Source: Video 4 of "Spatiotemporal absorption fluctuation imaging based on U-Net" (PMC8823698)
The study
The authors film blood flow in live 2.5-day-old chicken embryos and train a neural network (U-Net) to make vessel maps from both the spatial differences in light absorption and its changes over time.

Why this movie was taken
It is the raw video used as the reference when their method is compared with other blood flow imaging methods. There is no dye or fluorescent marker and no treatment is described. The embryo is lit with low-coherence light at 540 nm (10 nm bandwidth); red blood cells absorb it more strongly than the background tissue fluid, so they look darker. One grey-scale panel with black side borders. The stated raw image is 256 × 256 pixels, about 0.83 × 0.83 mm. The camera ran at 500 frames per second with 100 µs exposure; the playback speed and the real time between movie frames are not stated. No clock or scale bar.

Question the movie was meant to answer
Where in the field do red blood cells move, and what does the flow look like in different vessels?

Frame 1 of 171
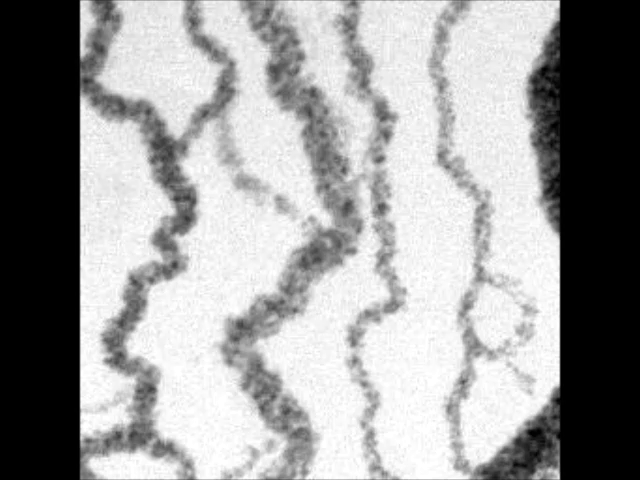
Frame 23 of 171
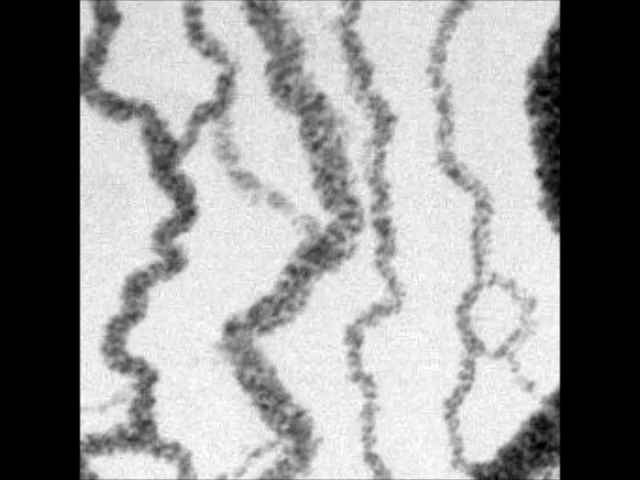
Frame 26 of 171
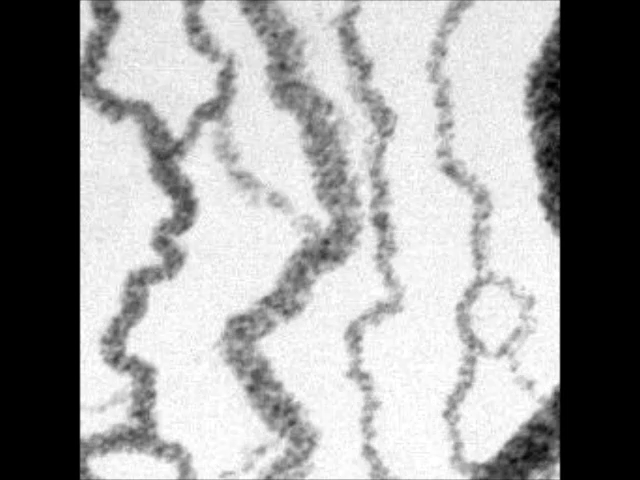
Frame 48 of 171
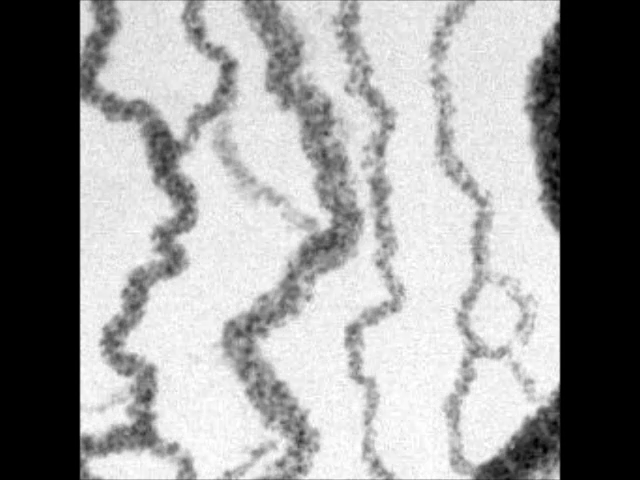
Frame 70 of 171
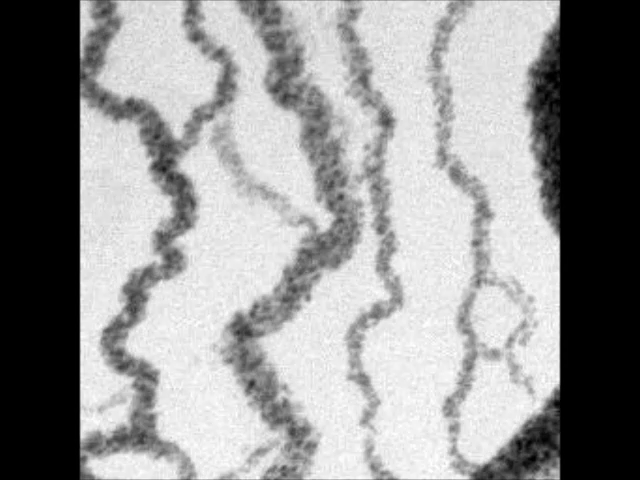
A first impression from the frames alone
Bridge bursts may be phase-locked to the late slowing part of the beat, with skipped beats. The notes call the bursts irregular and not clearly tied to the beat. In the contact sheets, oblique strands between the two vessels are clearest near frames 39, 64, 83, 122, 141 and 161-163, and something similar is partly present near frame 1. The recorded slow points are about 8, 47, 67, 87, 126, 146 and 166, so each strand falls roughly 2-8 frames before one. No clear strand is seen around frames 20-26 or 102, which would be missed beats. Inference: cell entry could be gated by the falling speed of the central stream, since red-cell partition at a branch is known to depend on the flow ratio. When the central stream slows, more cells could turn into the bridge. The sheets sample only about every 5 frames, which could create false regularity.

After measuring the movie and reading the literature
Cell clumps in a bridging vessel: beat-timing unproven
In one film of one chick embryo, a tiny bridge takes a larger share of a big vessel's stream as each heartbeat slows down, but its clumps of red cells are denser late in the beat in only 5 of 8 beats, so timing of the clumps by the heartbeat is not shown.

First, what came out against the idea. Waist absorption is higher late than early in only 5 of 8 beats. Learning the window on one half and testing on the other gives p=.05 and .26; rotating whole beats gives .20; the spectrum has no dominant line at the beat. In movie 3, the only other movie with a usable beat, a cross-link leans the opposite way and two side branches show nothing. The test that would settle it, the raw 500-per-second data over many beats, cannot be run here.

The bridge itself is genuine. Clear streaks leave the central vessel, cross the waist and climb a lane along the neighbour's left edge, while adjacent tissue stays flat. Flow is slowest at nine evenly spaced frames, 19.7 frames apart.

The reader's frames mostly hold: absorption is raised at 1, 39, 64, 122, 141 and 161-163, barely at 83, and low at 20-25 and 102. With every frame in view the regularity weakens. One spell (33-41) sits in fast flow, another (60-72) crosses a slow point, and the 'missed' beat near 20-26 runs into the next spell. In the reader's own window the excess is p about .005, but that window came from this movie; free windows give .02 to .15. A loose bias is possible.

On the proposed gate, two measurements differ. In absolute terms, cell throughput (absorption times speed) is lower around the slow point in 9 of 9 beats. As a share of the central vessel's cell flux, the bridge takes more late in 6 of 8 beats, beyond the flow split alone (p=.01-.02, same post hoc window). Central speed does not predict late absorption from beat to beat (r=.11).

The firmest result is about flow, in this one bridge. Its speed relative to the central vessel rises from early to late in 8 of 8 beats for one stretch of that vessel and 7 of 8 for the other; 6 to 8 of 8 for other windows. Left, right and lower-neighbour vessels do so in 0-1 of 8. The bridge's pulse is delayed. Ordinary partition, where a branch drawing more flow draws disproportionately more cells, could then favour late filling. That cause is untested, and the flow share does not predict which beats have bursts (r=.20).

The paper's Fig. 7 maps the bridge as a static link; no text read or figure viewed gives its timing. Best reading: irregular clumps in a pulsing side channel, with a suggestive late-beat bias.

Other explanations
(1) Changing flow split plus ordinary Zweifach-Fung partition, ~35%. For: bridge/central speed ratio rises from early to late in 8 of 8 beats (.243 to .324, lower stretch) and 7 of 8 (.245 to .283, upper stretch); with four other window choices 6-8 of 8. It is specific to the bridge: the left, right and lower-neighbour vessels rise in 0-1 of 8 beats, neighbour core in 4 and 2 of 8. Bridge speed lags (phase .50) central (.42-.45) and lower neighbour (.33). Cell share rises in 6 of 8. Against: late flow ratio does not predict late OD across beats (r=.20); the skip before 106.5 has ratio .34, the 118-124 burst the lowest, .26. Pressure was not measured; the mechanism is inference.
(2) Gating by the central stream's falling speed alone, ~5%. Against: r=.11 across beats, fast-phase burst at 33-41, flux lowest at slow points in 9 of 9.
(3) Clumps inherited from near-wall cell supply: a version of the best explanation. Against: mouth/downstream-edge OD correlates weakly with waist OD (|r|<.2); weak test at ~10 px/frame.
(4) Artefact, ~5%. Against: background-normalised OD, flat tissue, propagating streaks. Stills about every 5th frame against a 19.7-frame beat revisit similar phases (64, 83, 102, 122, 141, 161), inflating the look of regularity.

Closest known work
Nearest opened: PMC7571285 (passages): in vitro, cells generally enter the higher-flow branch, with reverse partition for skewed profiles. Same principle; left as new is only one beat-resolved embryonic example of a changing flow share, with its cell link unproven. PMC6750893 (passages): flow and cell distribution fluctuate at capillary bifurcations, transient analysis called for; mouse cortex, time-averaged. PMC5747476 (passages): zebrafish trunk vessel cell fluxes vary greatly, attributed to the cardiac cycle and cell dynamics; no phase of bursts at a bridge. PMC11480766 listed, not opened: cell lingering and partition, microfluidic. Searches 22-24, 29-31, 33-34 showed no listed title on beat-phase haematocrit at an embryonic cross-bridge.

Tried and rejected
First speed tracking gave no output, redone. Phase-randomised amplitude test underpowered, so AR, per-beat rotation and volume-coordinate nulls added. Eight positions along the bridge path: preferred phase moves .64 to .84, then .04, .28, .39 downstream, as transport predicts; detrended amplitude p .06-.28 at all eight. Block map: 10% of 669 vessel blocks reach p<.05 in the rotation test and the waist does not. Same window on eight main-movie paths: only the bridge below .05 (two-sided p=.036, uncorrected), right vessel .10. In a check the neighbour was more beat-consistent (Rayleigh p=.01, phase .50) than the waist (.067), but a check gave it p=.10. Bottom branch, fine branch and tail speeds or OD were unreliable and carry no weight. Not runnable: the 500-per-second raw data, more embryos, pressure.

